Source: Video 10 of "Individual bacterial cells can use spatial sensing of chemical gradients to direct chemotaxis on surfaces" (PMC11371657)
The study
The authors use microfluidics, cell tracking and a fluorescent reporter to ask how Pseudomonas aeruginosa, which crawls on surfaces by extending and retracting type IV pili (twitching), senses chemical gradients.

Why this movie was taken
It is one of 16 fields of view from experiments in which cells on the surface of a Y-shaped flow channel meet a gradient of succinate (an attractant, 0 to 2 mM) whose direction is switched by 180° during filming. The strain is PAO1 ΔpilT expressing PilT-YFP, a fusion of the pilus retraction motor. Greyscale shows PilT-YFP fluorescence; false-colour blue is a dye marking the succinate-containing medium. The arrow at the bottom points towards higher succinate. Flow runs from top to bottom. Single panel; YFP images about 2.5 min apart; printed clock 0.0 to 57.5 min; scale bar 10 µm. The movie pauses at times, and author labels may mark scored cells.

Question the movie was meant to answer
In cells that are not moving, does the distribution of PilT-YFP change after the gradient is switched, and does any change relate to the gradient's direction?

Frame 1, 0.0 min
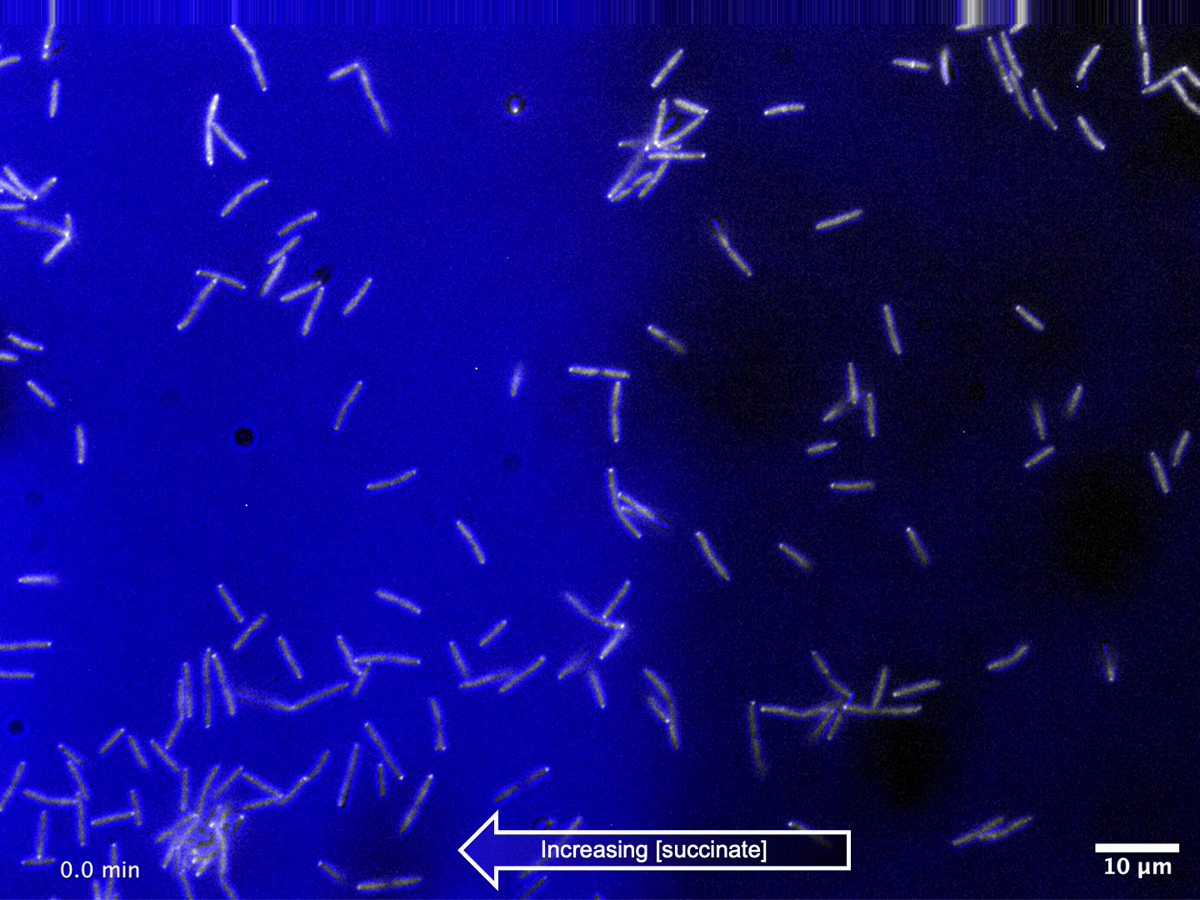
Each rod here is a *P. aeruginosa* cell attached to the channel floor. Such cells crawl by polar type IV pili: PilB drives extension and PilT, a hexameric ATPase, drives retraction, pulling the cell toward where the pilus tip has stuck. Other work shows that active pili tend to concentrate at the leading pole and that a cell can reverse by switching the active pole, with the Pil-Chp system among the regulators. In these cells PilT-YFP replaces native PilT, so bright polar spots report where the retraction motor gathers, though not directly whether pili are working.

The experiment will reverse the succinate gradient around cells that stay put. A stationary cell cannot sample the gradient by travelling, so motor relocation tied to the new direction would suggest it compares its two ends. The switch also changes local concentration over time, so that must be separated out.

At the start, PilT-YFP is already polarised in many cells: some carry one brighter pole, others spots at both, over a diffuse cell-body signal. The dye falls steeply across a central band, where cells probably meet the strongest gradient. Cells point in many directions, singly or in clusters, with no obvious common bias of bright poles up-gradient. One frame cannot show which are moving.

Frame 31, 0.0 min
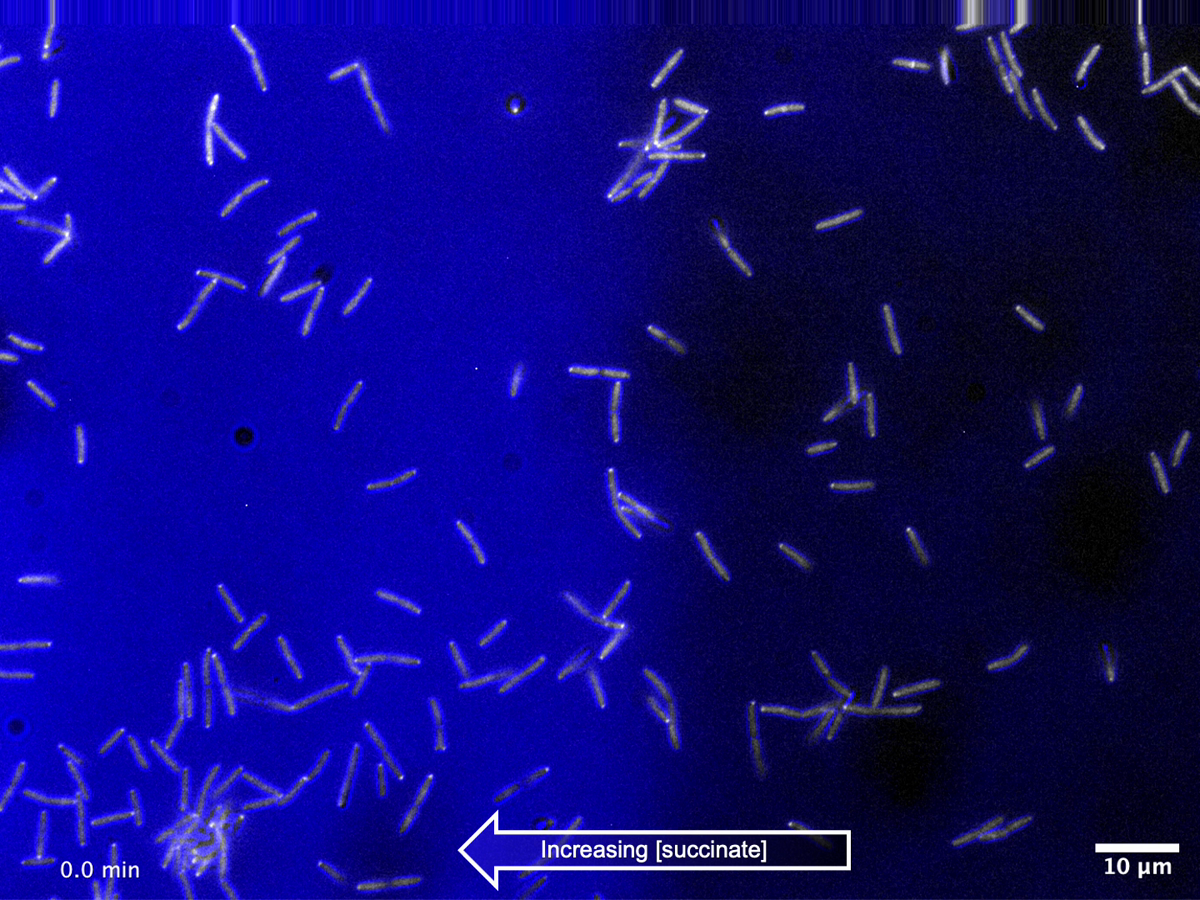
The cells have had no time to respond: the clock still reads 0.0 min and the movie is paused on its first image. Every cell keeps its position and its pattern of polar PilT-YFP because this is the same instant, so the match does not show that the cells are stationary or that the motor is stably anchored at the poles.

What the pause does give is the starting state under the original gradient. PilT is already unequal between the two poles in some cells before any switch, so a one-sided spot later on will not by itself be a response to succinate. The informative event would be a cell that stays in place while PilT-YFP fades at one pole and builds at the other, most tellingly in the steep band between the succinate-rich and succinate-poor streams.

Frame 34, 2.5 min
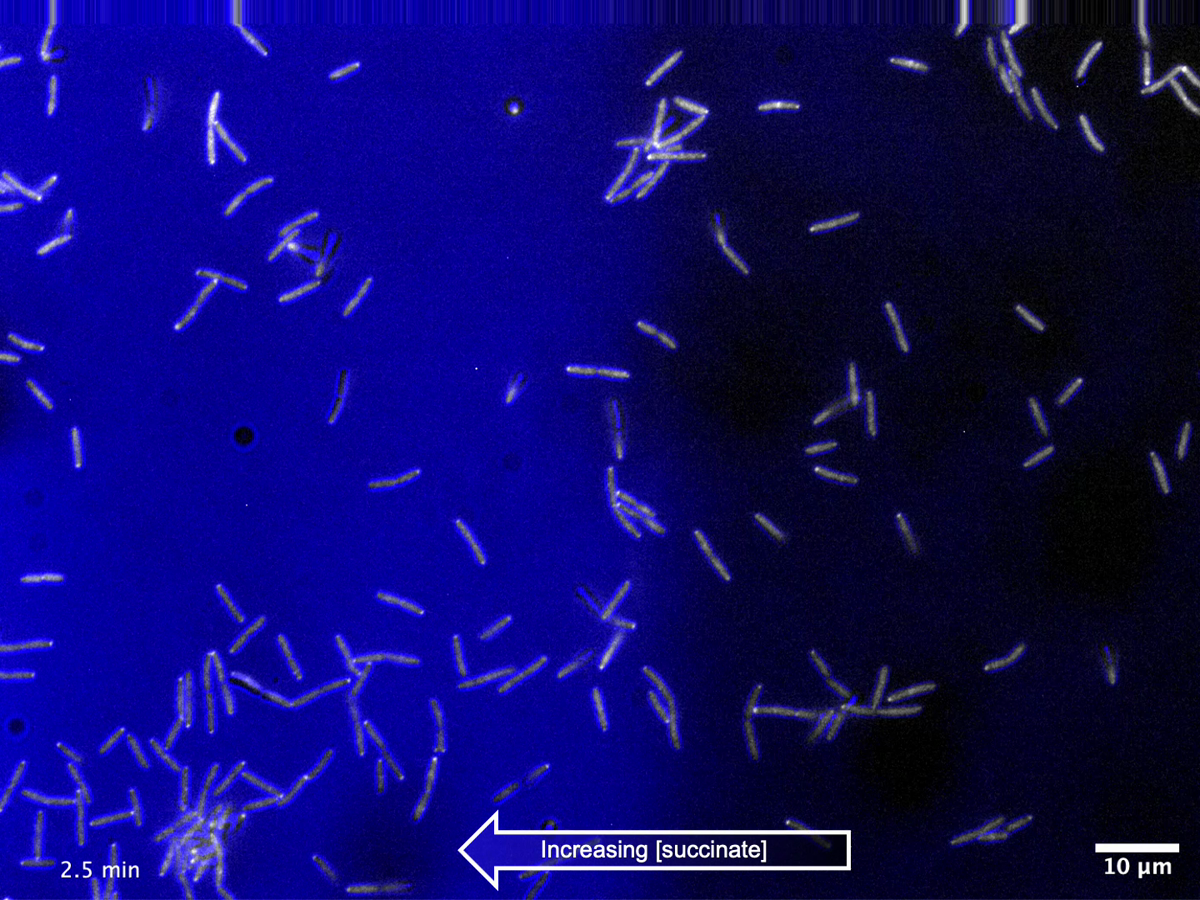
Under the original gradient, most cells hold their place while a minority twitch, which shows that PilT-YFP supports retraction in at least some of this ΔpilT population. The clearest mover is a lone cell on the succinate-poor side of the steep band: it advances about 5 µm along its own axis, up-gradient and against the flow, so drift cannot explain it. Its brighter PilT-YFP pole leads, as expected if pili pull from that end, though one cell does not establish a rule. Others pivot or shift within groups, probably through pili or tugs from neighbours.

A few bodies have faded or show dark, displaced outlines, probably because they tilt off the surface or moved between the two exposures; their polar signal is unreliable.

Most stationary cells keep similar polar patterns, with no convincing exchange of bright poles. This gives a short pre-switch baseline. Several rods are constricted at mid-cell, so division could also alter polar patterns later.

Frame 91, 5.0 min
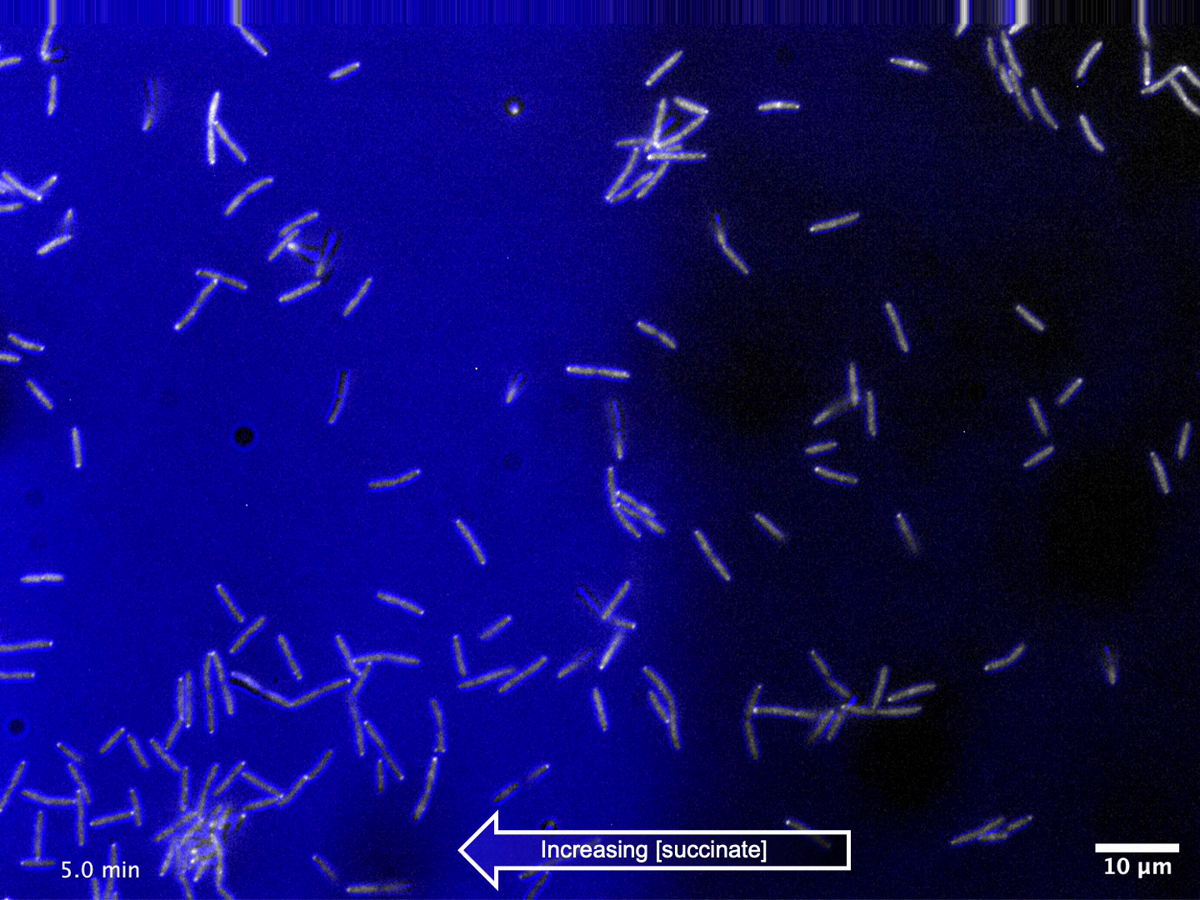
The system gives no new information over this interval, because the picture shown at 5.0 min is the 2.5 min image held over while the clock advances. Every cell keeps its position, and PilT-YFP keeps the same polar pattern in single rods and in clusters, down to the same faint bodies and dark, offset outlines. Living cells, some of which twitched during the previous 2.5 min, and tilted cells in flow would not match this exactly.

I therefore do not read it as the whole population stopping its pili at once, nor as evidence that the motor stays put at the poles. It also cannot separate tilted bodies from movement between exposures. The practical consequence is that the next new image will carry about 5 min of movement from 2.5 min, so apparent speeds should be halved accordingly.

The cells have still experienced only the original gradient, with its steep central band, so nothing here tests the response to its reversal.

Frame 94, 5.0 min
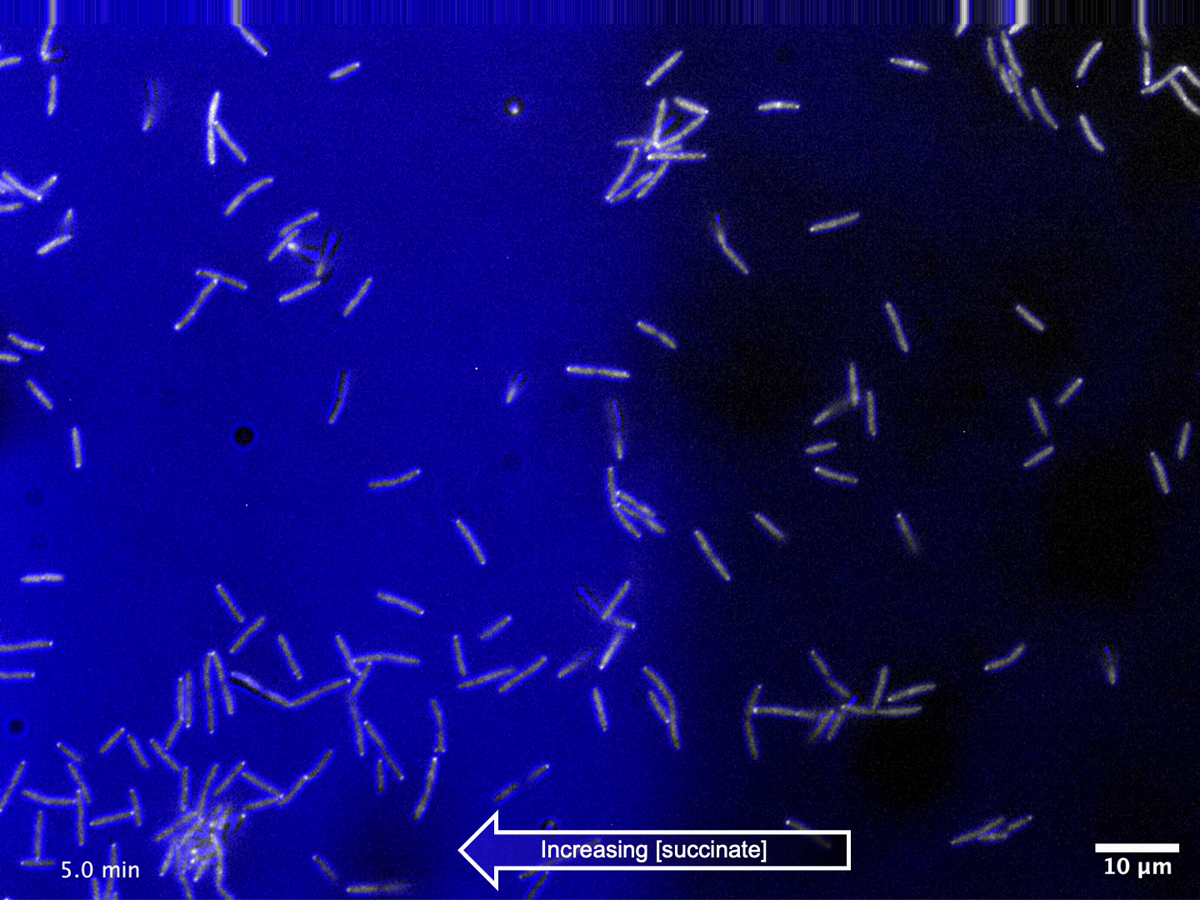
No biological time passes here: the clock stays at 5.0 min, and every cell keeps the same position and polar PilT-YFP pattern. The movie is holding one image, so this adds no evidence that the cells are stationary or that the motor is stably anchored.

The still image does pick out cells worth following after the switch. Just on the succinate-poor side of the steep band, two isolated rods carry their brighter PilT-YFP spot at the end facing higher succinate, and another rod near the band has a spot at each pole. If cells compare succinate between their two ends, a reversal should favour motor build-up at the opposite pole of the first two. Two hand-picked cells cannot show a bias, though, and clustered rods are poorer tests because touching poles blend their signals. The original gradient still stands, so the response itself remains untested.

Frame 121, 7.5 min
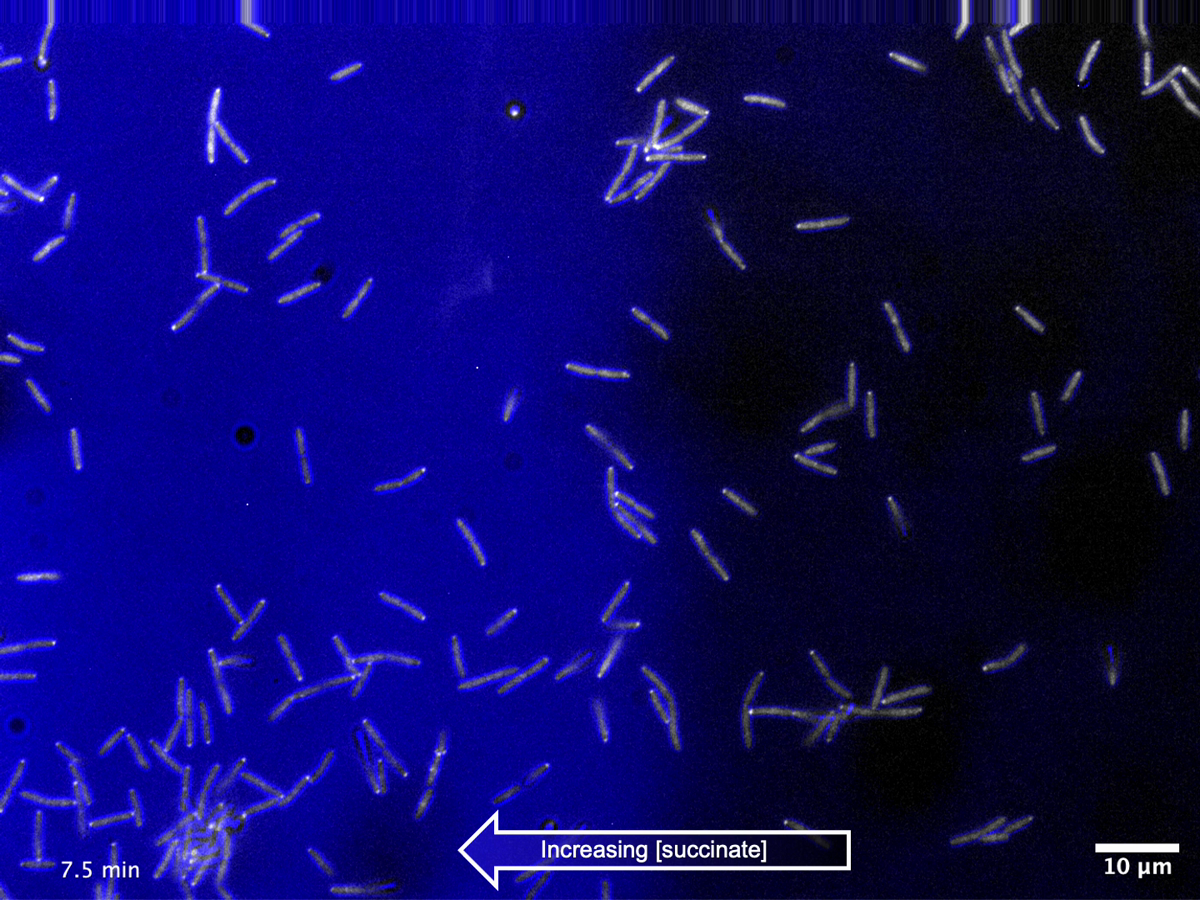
Cells are twitching again under the unchanged original gradient. Because the 5.0 min picture repeated the one from 2.5 min, the displacements seen here have built up over about 5 min, so the fastest rods crawl at roughly 1 µm per minute.

On the succinate-poor side, several isolated rods move along their long axes toward higher succinate. One advances about 5 µm, also against the flow, while others creep 1–2 µm. In the clearest of these the brighter PilT-YFP pole leads, consistent with retraction pulling from that end, though a few cells cannot establish chemotaxis. Because some rods near the band creep, isolated position alone does not qualify them as stationary test cells.

Elsewhere one rod swings around near the steep band, probably pivoting on an attached pole. In the succinate-rich stream several faint or dark-outlined bodies vanish and rods appear at new sites, suggesting detachment, arrival or rapid displacement. Most other cells hold position without a clear PilT-YFP pole swap.

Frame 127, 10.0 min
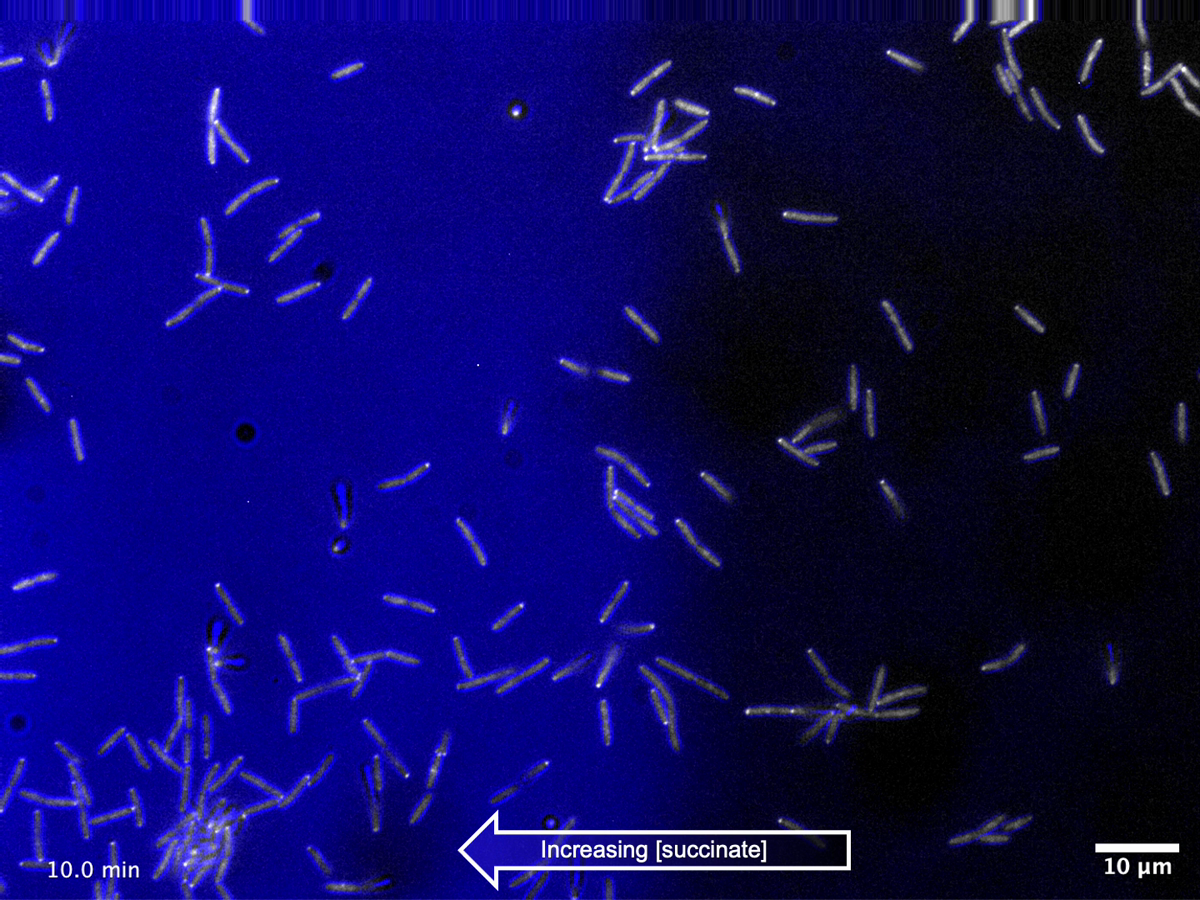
A rod at the edge of the steep band completes division. Its constricted mid-cell is now a gap between two daughters, each with PilT-YFP at its outer, old pole and little at the new inner pole. Division has therefore left sisters with opposite polarity in the same gradient, so one-sided PilT need not report succinate. The inner ends have blurred, probably by lifting off the surface, which would also dim any motor there.

Twitching up-gradient continues on the succinate-poor side: one isolated rod advances about 3 µm against the flow and a neighbour about 2 µm, both with the brighter PilT pole leading. A curved rod leaves the chained cluster, and a rod of similar length appears about 8 µm up-gradient, possibly the same cell.

In the succinate-rich stream, a rod vanishes and a dark-outlined cell appears downstream, suggesting partial detachment. Most stationary cells keep their PilT pattern, extending the pre-switch baseline.

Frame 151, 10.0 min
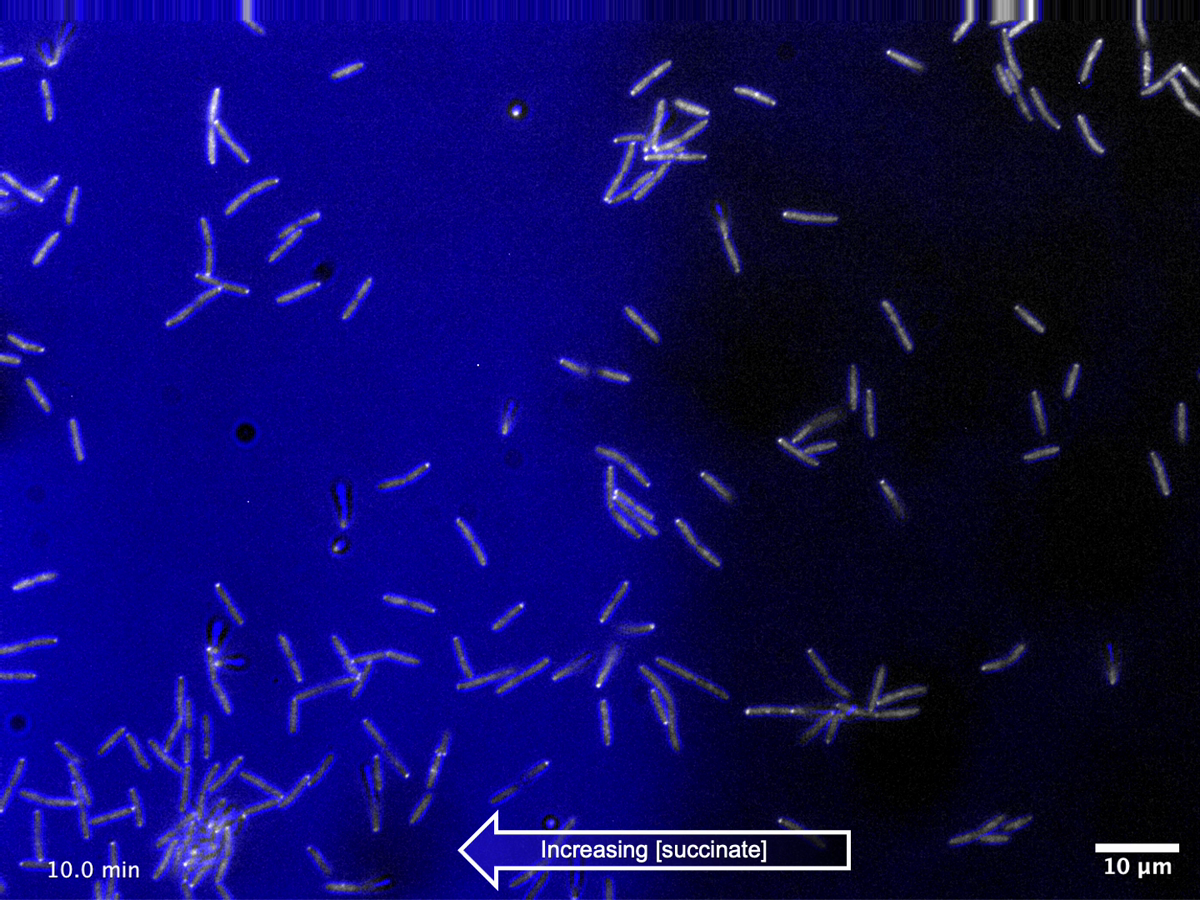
No biological time passes here: the clock stays at 10.0 min, and every cell keeps its place and polar PilT-YFP pattern. The movie is holding one image, so this adds nothing about motility or how firmly the motor is anchored. The succinate gradient still has its original direction.

The two sister cells at the edge of the steep band could become a useful internal comparison. One has its bright PilT pole facing higher succinate, its sister the pole facing lower succinate. If cells compare their two ends, reversal should favour motor build-up at the new inner pole of the first sister, while the second would already be aligned. If a concentration change over time drives relocation, both might switch regardless of orientation. New poles probably also gain motor as they mature after division, so build-up there would be ambiguous, and this pair alone could not settle the question.

